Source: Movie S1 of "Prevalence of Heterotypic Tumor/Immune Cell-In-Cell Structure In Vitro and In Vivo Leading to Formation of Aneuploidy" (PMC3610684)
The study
The authors survey cell-in-cell structures, in which a living immune cell enters another living cell. They co-culture many human and mouse tumour, normal and stem cell lines with immune cell lines, and also examine tumour and inflamed liver sections.

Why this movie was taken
It follows live NK92MI cells (a human natural killer line) that have entered one PLC/PRF/5 cell (a human hepatoma line). PLC/PRF/5 cells, grown as a monolayer, were labelled with CellTracker Green BODIPY, a whole-cell dye; NK92MI cells were labelled with CellTracker Red CMTPX, also a whole-cell dye. There is no nuclear marker. Single panel, fluorescence microscopy, with green and red shown together; red is faint in the two frames seen. The methods give one image every 5 min and the text mentions about 60 min of observation, but the file has about 115 distinct frames, so the real time span is unsure. No clock or scale bar is visible.

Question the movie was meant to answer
What happens over time to NK92MI cells inside a PLC/PRF/5 cell, and to the host cell?

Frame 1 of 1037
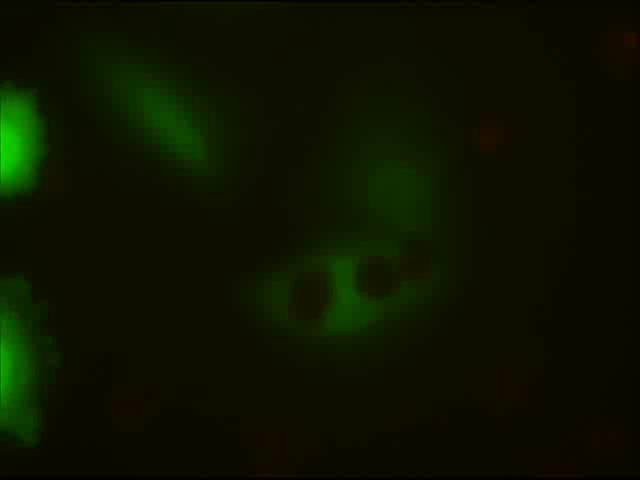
The system is a heterotypic cell-in-cell structure, in which NK92MI killer cells sit inside a living PLC/PRF/5 hepatoma cell. NK cells normally kill from outside, forming a synapse and releasing perforin and granzymes. In other work on cell-in-cell structures, the inner cell lies in a host membrane-bound vacuole and may die and be degraded by lysosomes, divide, or escape. The movie asks which fate follows here, and whether the host survives.

At the start, the central hepatoma cell appears to hold two NK cells in its body and perhaps a third at one end. Its BODIPY-labelled cytoplasm is displaced around two rounded gaps and a less distinct third, which carry only faint CMTPX. Such sharp exclusion fits whole cells in vacuoles, although with so little CMTPX and no nuclear marker, a fluid-filled vacuole or the host nucleus cannot be ruled out for any one gap. The host still retains its dye and has a tapered, spread outline without blebs, so its plasma membrane is probably intact. It is dimmer than the hepatoma cells at the field's edge, but uneven loading or focus could explain that. Scattered weak CMTPX spots elsewhere are probably NK cells that remain outside. One frame cannot show whether the inner cells are alive.

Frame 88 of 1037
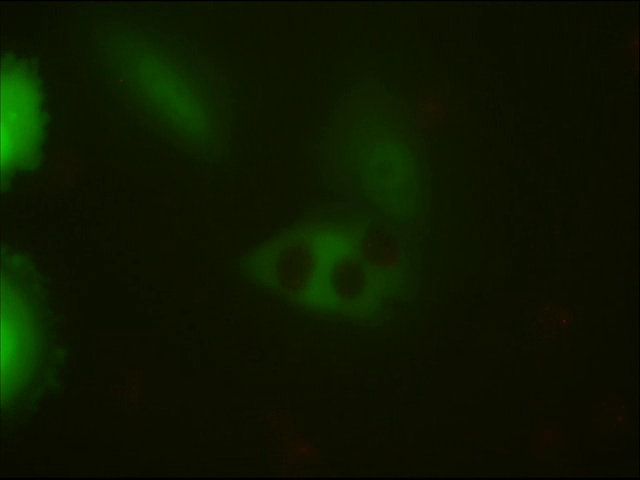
The host is reshaping around its inner cells, which shift but stay in place, with no sign yet of death, division or escape. It shortens from a spindle to a broad wedge as the end beside the third gap draws in, most clearly late in the interval, after allowing for a drift of the whole field. The first two gaps come closer together, and the third moves inward and toward the neighbouring hepatoma cell. Host cortical actomyosin could drive this, or the NK cells could be pushing from within; the dyes cannot separate the two.

The third gap holds clear CMTPX specks, so it is probably an NK cell, though at the host's margin it may be only partly enclosed. The neighbour's centre is an oval brighter than its surrounding cytoplasm with a small dark spot in it, probably a nucleus with its nucleolus. If BODIPY is also stronger over the host's nucleus, the gaps are not that nucleus; the brightest zone, squeezed into an hourglass between the first two gaps, is the better candidate. The host's retained BODIPY argues against perforin-type lysis so far. Outside, one weakly labelled NK cell appears to migrate toward the neighbour's edge.

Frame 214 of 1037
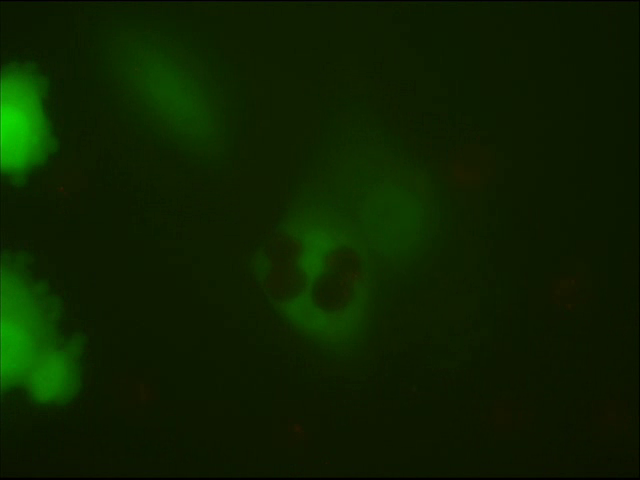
The hepatoma host keeps rounding up around its NK cells, which now lie in two tight pairs. The second and third gaps meet first and end as one two-lobed space, with a thin rim of host cytoplasm on its outer side. The third NK cell therefore now looks enclosed, although overlap in widefield cannot be excluded. Their vacuoles may have fused or may only be pressed together.

Midway through the interval, the first gap roughly doubles its area within two successive images, then pinches into two lobes, each nearly as large as the original cell. Dividing a sphere into two equal daughters would raise the total area by only about a quarter, so a second NK cell entering from the margin or emerging from behind the first fits better than division. CMTPX spans the enlarged gap, which argues against a mostly fluid swelling, but one cell flattening in its vacuole remains possible, and without a nuclear marker none is established.

The host's tapered end has withdrawn, but its cytoplasm stays labelled and unblebbed. Its modest dimming is shared by nearby cells, suggesting bleaching or focus rather than lysis. By contrast, the bright edge cells keep changing their knobbly, bleb-like margins, and a large rounded lobe appears late beside one, perhaps a big bleb or another cell.

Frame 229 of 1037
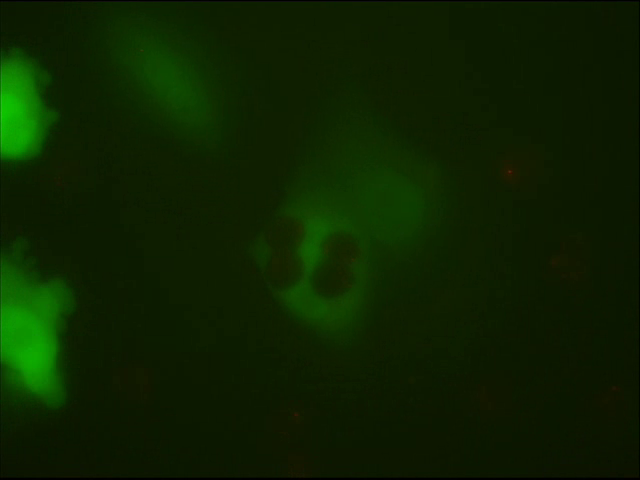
The inner NK cells stay in the host as two tight pairs, and each pair now reads more clearly as two rounded bodies. The lobes of the first gap become more nearly equal and stack along the host's margin, while the notch in the other pair deepens. A persisting, sharper pinch fits two cells pressed together better than one cell briefly deforming. It still cannot separate a division from a second cell coming into view, and slightly better focus could add to the sharpness. The host's cytoplasm still surrounds and separates the pairs, with BODIPY retained and no blebs, so it shows no sign of lysis.

Outside, the faint NK cell near the neighbouring hepatoma cell seems to have moved farther off and now shows a brighter CMTPX speck, if it is the same cell. The bright edge cell replaces its large rounded lobe with a tapered extension, making a changeable protrusion more likely than a separate cell, and probably reflecting active cortical contractility.

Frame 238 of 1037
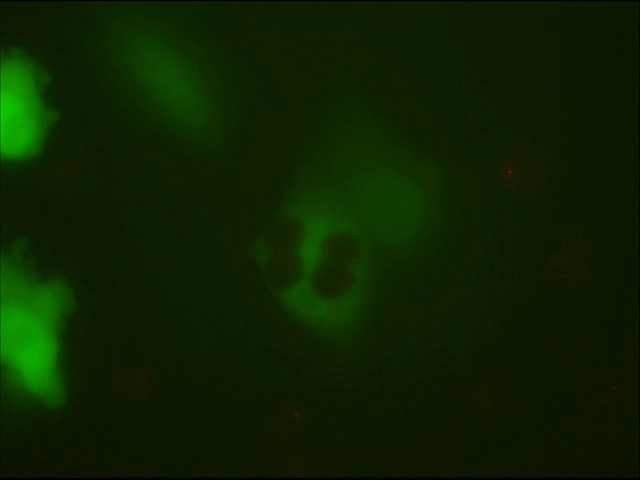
The cell-in-cell structure does not change over this interval, because no new image of it was taken: the same exposure is simply held across these frames. The NK cells therefore still appear as two tight pairs inside the hepatoma host, with the same notches between their lobes and the same bright bridge of BODIPY signal separating the pairs, and the host shows no new loss of dye or blebbing.

Even the restless margins of the bright edge cells and the CMTPX specks of the NK cells outside hold exactly the same shape and position, as expected of a held image. Each distinct image lasts about twelve frames, so the file holds about 83 of them. The stillness therefore says nothing about whether the inner cells are alive or the pairs are stable, and it leaves the origin of the first pair, by division or by a second cell coming into view, as open as before.

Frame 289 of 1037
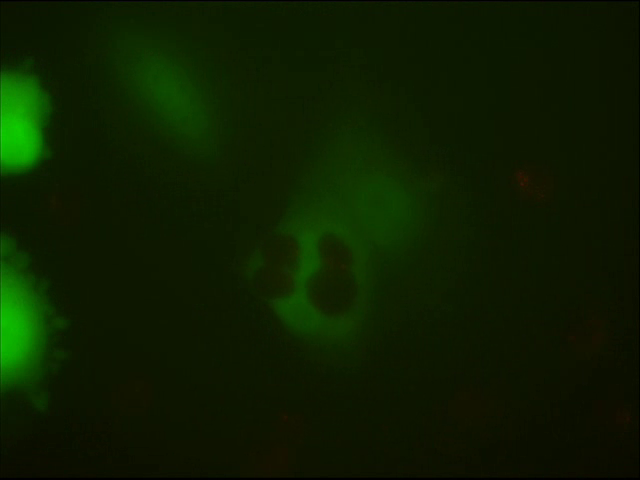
The hepatoma host still holds its NK cells as two pairs, but the cells are now rearranging within it. In the pair nearer the neighbouring hepatoma cell, one lobe gradually enlarges and rounds while its partner narrows, so the pair lengthens across the host. The NK cells may be turning or deforming against each other, or one vacuole may be swelling. An early step toward NK death or division is possible, but neither is visible. Faint CMTPX near the waist supports NK material there, not pure fluid.

The pair at the free margin flattens, and its outer BODIPY rim becomes hard to see beside one lobe. The host may be stretched very thin there or open to the outside, but softer focus prevents calling this release. Elsewhere the host keeps its dye and shows no blebs.

The bright edge cell swaps its tapered extension for many small, changing blebs while staying strongly labelled. This fits cortical contraction without lysis, though early apoptosis is possible.

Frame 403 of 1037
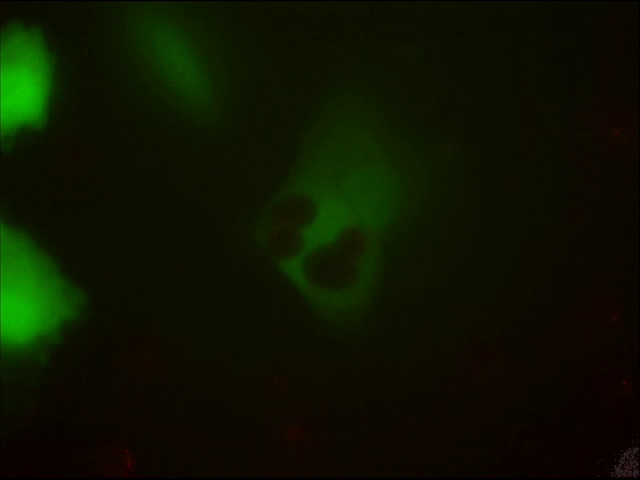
The two NK pairs turn and deform within the hepatoma cytoplasm, but none of the cells visibly dies or escapes. In the inner pair, the large lobe swings outward beneath its smaller partner, so the pair tilts gradually across the host. The free-margin pair also tilts, and its outer lobe flattens and becomes indistinct before both lobes round up again behind a faint BODIPY rim. This weakens the earlier suggestion that the host had opened there. NK motility or host actomyosin could be turning them, and repeated deformation fits soft cells better than rigid remnants, though it does not prove they are alive.

The host and the "neighbour" now form one continuous tapered body with no clear boundary, so my earlier division into two cells may be wrong. The oval with its dark inner spot still looks like a nucleus. If the bright bridge between the NK pairs is the host's own nucleus, squeezed between them, the oval is a second one, belonging either to an overlapping neighbour or to a binucleate host.

The bright edge cells alternate between blebbed and smoother margins while retaining dye, favouring reversible cortical contraction over apoptosis. Outside, a faint NK cell appears to migrate away.

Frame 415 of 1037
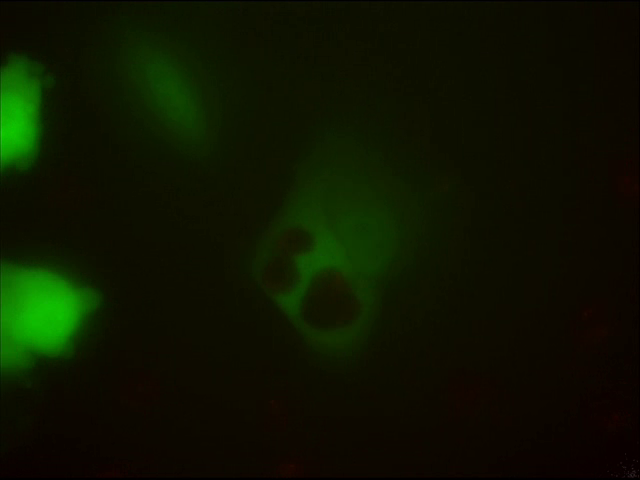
The two NK cells of the inner pair have packed together in the hepatoma host: their notch disappears and one rounded, slightly angular space replaces the two lobes. This happens in a single step between distinct images, with a field shift and probable refocusing, so its speed is unknown. The space covers roughly the same area as both lobes did, which argues against one NK cell having left. The cells may be pressed together in a shared vacuole or partly stacked; fusion or a reversed division is possible but unsupported.

The free-margin pair does the opposite: its lobes narrow and the host cytoplasm indents more deeply between them, still behind a thin BODIPY rim. The host keeps its dye without blebs, so lysis remains unseen.

A faint oblique edge now separates the NK-bearing cytoplasm from the dimmer region with the ring, so the two-cell reading I doubted is open again. The lower bright edge cell gathers into a rounder body with a blunt protrusion, consistent with continued cortical contraction.

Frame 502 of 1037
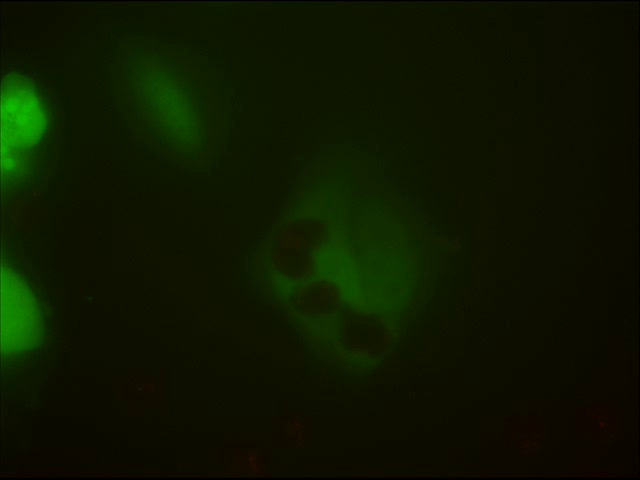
The NK cells of the inner pair separate again inside the living hepatoma host. Their shared space first lengthens, then pinches at the waist, and finally becomes two gaps with host cytoplasm pressing in until at most a narrow contact remains. The sequence resembles cytokinesis, but two lobes were already there before they packed together, so two NK cells pulling apart is simpler. Their combined area stays roughly the same, which argues against swelling or loss of a cell and weakens the fusion idea. NK motility or host contraction could drive this.

The free-margin pair does the reverse, merging into one bean-shaped space with faint CMTPX inside. The host keeps its BODIPY and its smooth outline.

The upper bright edge cell changes differently: it brightens sharply, then gathers into rounded, grape-like lobes with small bodies beside it. This resembles apoptotic condensation and fragmentation, so I should no longer favour reversible contraction for that cell. A CMTPX-labelled NK cell sits close outside it as this happens, which makes killing by contact possible, but no contact or granule release can be seen. The lower edge cell retracts to a smooth, somewhat dimmer dome.

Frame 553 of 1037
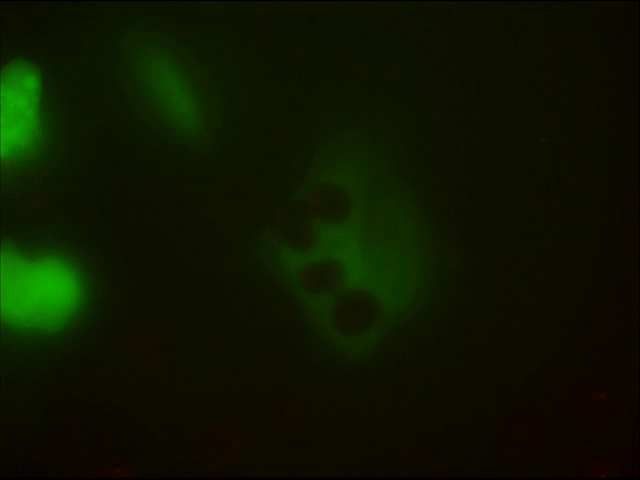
The NK cells keep changing shape and now show as four distinct bodies in the hepatoma host. In the free-margin pair, the bean-shaped space narrows, then notches again, and one NK cell rounds up deeper in the cytoplasm while its partner stays at the edge. Beside that partner the BODIPY rim is almost lost, so the NK cell may be barely covered or starting to leave. A similar loss reversed earlier, so I would not call it escape. In the inner pair, the larger cell stretches, then rounds, against its smaller partner. This repeated, reversible deformation suggests motile NK cells or a contracting host, with no visible division or death. The host retains its dye without blebs.

The lower bright edge cell sprouts small blebs, then a broad lobe that becomes a rounded bulge, consistent with cortical contraction and pressure-driven protrusion. The upper cell's outline smooths into a column, but its margin then stops moving and bright round bodies stay fixed inside it from image to image. Arrest straight after the grape-like stage supports death or severe injury rather than recovery, with BODIPY still retained.

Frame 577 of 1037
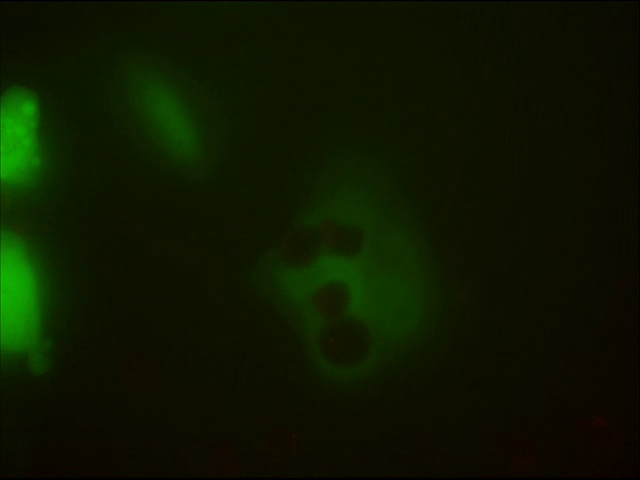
The inner NK cells keep jostling inside the hepatoma host, and none has left. In the pair away from the free margin, the smaller cell briefly elongates into contact with its larger partner, then rounds up. The larger cell swings beneath it and expands modestly, blunting the host's tapered end. Cell flattening, vacuole swelling or focus could explain the expansion; progressive swelling would be needed to suggest NK death.

The margin cell becomes rounder and more distinct against BODIPY-labelled cytoplasm, which further weakens the hint of escape. Its deeper partner squares off, then becomes notched, with CMTPX concentrated toward the junction. This probably reflects a polarised or squeezed NK cell, although early division or overlap is possible. The host stays labelled and unblebbed, so the inner cells still cause no visible lysis.

The lower bright edge cell withdraws its bulge and leaves small blebs at one end, consistent with cortical contraction. The upper one keeps the same round bodies in almost the same places, so it is no longer actively blebbing, as expected of a dead or arrested cell that still holds its dye.

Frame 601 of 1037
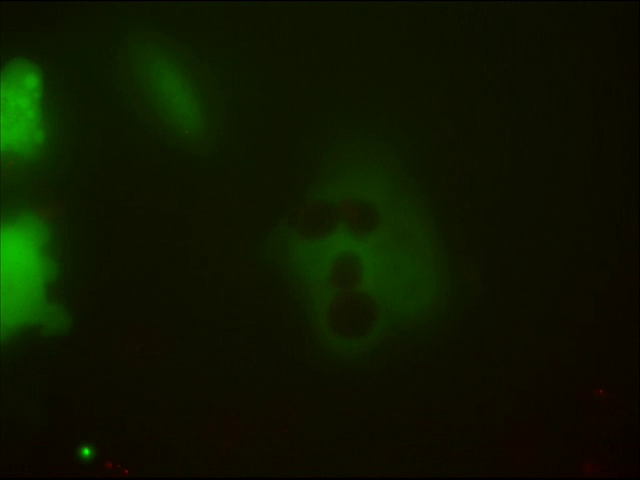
The NK cells keep changing shape inside the hepatoma host, and all four remain there. In the free-margin pair, the squared, notched deeper cell has rounded up by the latest image, leaving two similar bodies in contact. Its notch did not become a division furrow, so squeezing or a brief polarised shape now explains it better than early cytokinesis. Faint CMTPX stays on the side facing its partner. In the other pair, the smaller cell lengthens against its larger partner, which stays round and does not enlarge further. This weakens the swelling-before-death idea, though the dyes still cannot show viability. The host keeps its BODIPY and shows no blebs, so neither lysis nor release is visible.

The lower bright edge cell pushes out a broad, smooth lobe, then withdraws it and forms paler blebs along its margin. This repeated cycle fits cortical contraction and pressure-driven protrusion. The upper edge cell stays motionless with its fixed round bodies, so it is probably dead or badly injured, while an NK cell outside lies against the still active lower cell.

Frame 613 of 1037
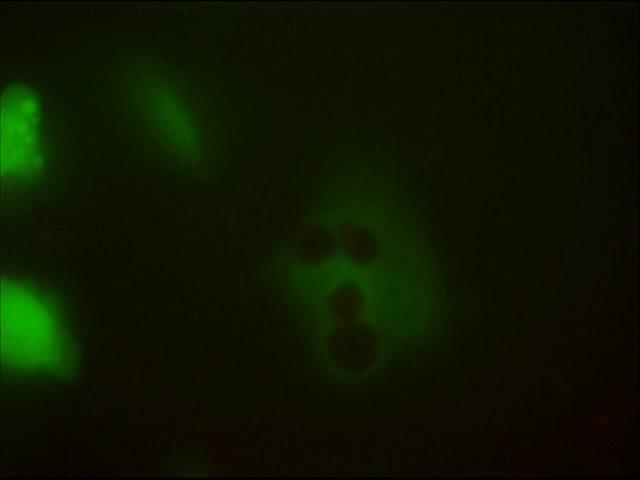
The NK cells keep changing shape inside the intact hepatoma host, and all four remain. In the free-margin pair, host cytoplasm now fills more of the gap between the two cells, which suggests that they are separate bodies pulling apart. The deeper one extends a small bud holding faint CMTPX, probably a protrusion or the rear of a polarised NK cell, though a bleb or small fragment is possible. In the other pair, the smaller cell tapers away from its larger partner while staying in contact with it. The larger cell remains round, and any gain in size is too slight to suggest swelling.

The host keeps its BODIPY and an unblebbed outline, so lysis is still not seen. The lower bright edge cell loses its blebs and draws back into a smooth dome with a blunt extension, even after allowing for a field shift. That supports reversible cortical contraction over apoptosis. The upper one does not change its rounded bodies at all, which contrasts with its active neighbour and fits a dead or arrested cell.

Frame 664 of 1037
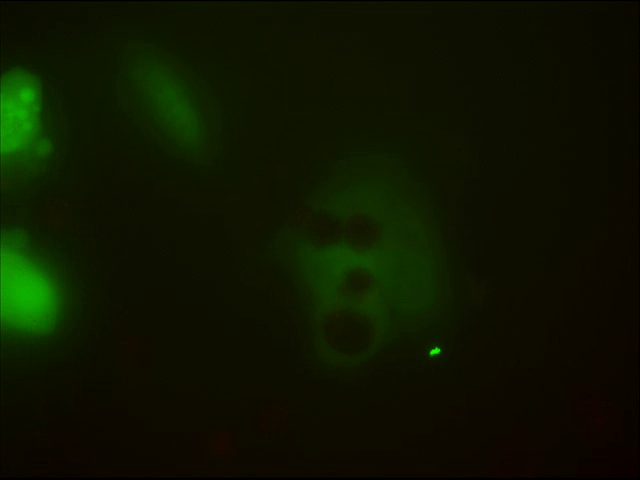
The inner pair of NK cells now separates while the free-margin pair closes up again, all inside a host that stays intact. The smaller inner cell first gives up its taper and rounds against its larger partner, then host cytoplasm fills the space between them. It looks smaller, perhaps because it is turning or moving out of focus; shrinkage before death is possible. The larger cell becomes slightly angular without swelling.

In the free-margin pair, the deeper cell's bud disappears, favouring a transient protrusion over a fragment, and the renewed contact means the pulling apart I described did not last. The margin cell's outer side is again indistinct, with faint CMTPX beyond it, so it may be reaching toward the host edge, but escape is not shown.

The host keeps its BODIPY and shows no blebs; the intense speck nearby is far brighter than its cytoplasm, so probably debris. The lower edge cell rounds, tapers and blebs repeatedly, while a small round body bulges farther from the upper one, keeping apoptotic injury possible.

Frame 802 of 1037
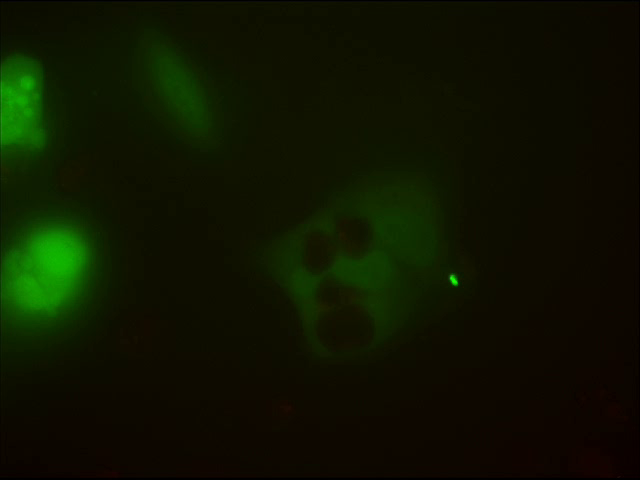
The NK cell at the free margin draws back into the hepatoma host, which argues against the escape I raised. It first stretches toward the edge and its outer side blurs, then it rounds up and finally lies as an oval with a broad band of BODIPY-labelled cytoplasm outside it. The NK cell may have moved inward, or the host may have spread around it.

In the inner pair, the smaller cell elongates into a bar, then becomes two-lobed and presses against its larger partner. Its regained area makes shrinkage before death less likely. CMTPX is mostly in one lobe, which fits a polarised cell, perhaps with fluid space beside it, better than two equal daughters, though division is not excluded. The larger cell is indented, then widens again.

The host becomes more angular but keeps its dye, without blebs. By contrast, the lower bright edge cell rounds, then breaks up into clustered lobes in the latest image, so apoptosis now rivals reversible contraction there.

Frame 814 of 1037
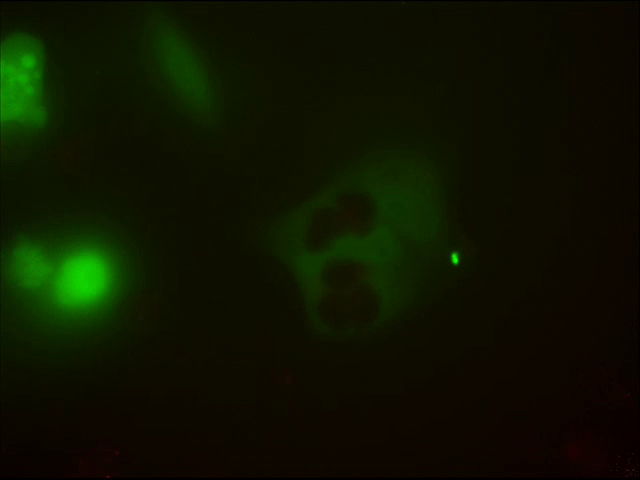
The NK cells change partners' contacts but stay inside the hepatoma host, and its smooth, BODIPY-filled cytoplasm still shows no lysis. In the inner pair, the smaller cell loses its two lobes and rounds into one oval, which argues against the division I left open and favours a polarised or squeezed cell. Its larger partner now looks broader and faintly bilobed, with weak CMTPX toward the middle. Its partner may be indenting it, or it may be folding or overlapping another body; early division is possible, but no furrow has cut through. In the free-margin pair, both cells tilt together and their contact widens, with CMTPX near the junction.

The lower bright edge cell's clustered lobes resolve into a compact, intense sphere and a separate-looking, dimmer, grainy body. This happens between successive distinct images, so its speed is unknown. Apoptotic rounding with a shed fragment is plausible, but two adjoining cells coming apart is equally possible. The sphere's strong BODIPY argues against its lysis.

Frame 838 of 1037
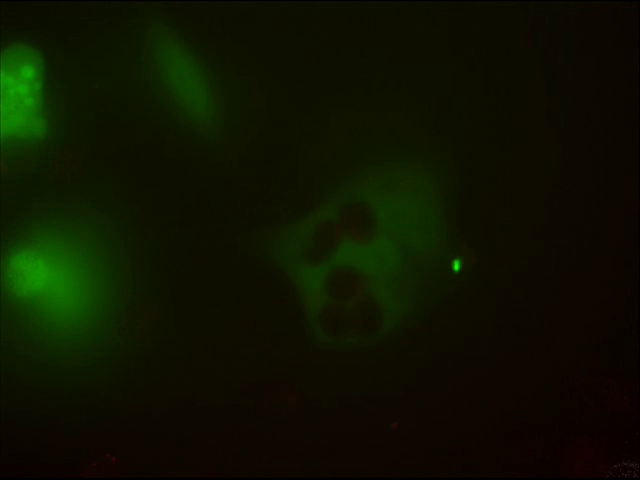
The broad NK cell of the inner pair now looks like two rounded bodies lying side by side inside the intact hepatoma host. Its faint bilobed shape sharpens into two lobes with a thin line of BODIPY signal between them, and both lobes persist across successive images. This makes division inside the host a stronger possibility than before, but a fifth cell coming from behind, or a deeply folded single cell, would look similar, and no chromosomes are visible. The smaller cell above rounds up, with weak CMTPX along its side. In the free-margin pair, the outer cell narrows to an oval and the contact shrinks, with CMTPX still near the junction. The host shows no blebs or dye loss.

The intense sphere at the field's edge abruptly becomes a broad, lingering glow while the host stays sharp. The cell has probably detached and lifted out of focus, since dye released by lysis should disperse; detachment would fit apoptosis, but mitotic rounding is also possible.

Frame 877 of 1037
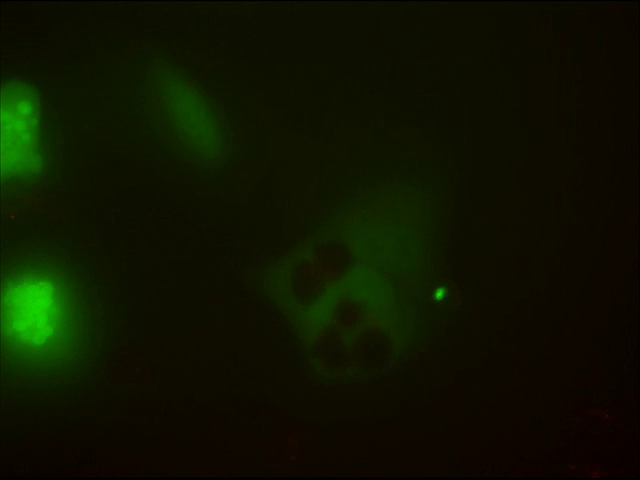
The broad NK cell of the inner group now resolves into two similar rounded bodies, so the intact hepatoma host appears to hold five. The split is not steady: the two lobes first blur into one wedge-shaped space, then a notch returns, and finally BODIPY-labelled host cytoplasm fills most of the gap between them. This favours two separate cells over one folded cell. Together they cover about the same area as the single broad body did, and that body was nearly twice the size of its fellow NK cells, so no newcomer need have joined. Either one large cell divided inside the host or two cells had been pressed or overlapped in one outline; no chromosomes are visible to decide. The cell above them looks smaller, perhaps squeezed or turned. The free-margin pair rounds up, then regains a broad contact, with CMTPX near the junction. The host shows no blebs or abrupt dye loss.

The intense edge cell returns to focus against the grainy body, extends a blunt protrusion, then withdraws it into a compact, grape-like cluster. My suggestion that it had detached was therefore premature. Apoptotic blebbing is likely, although its retained BODIPY argues against lysis.

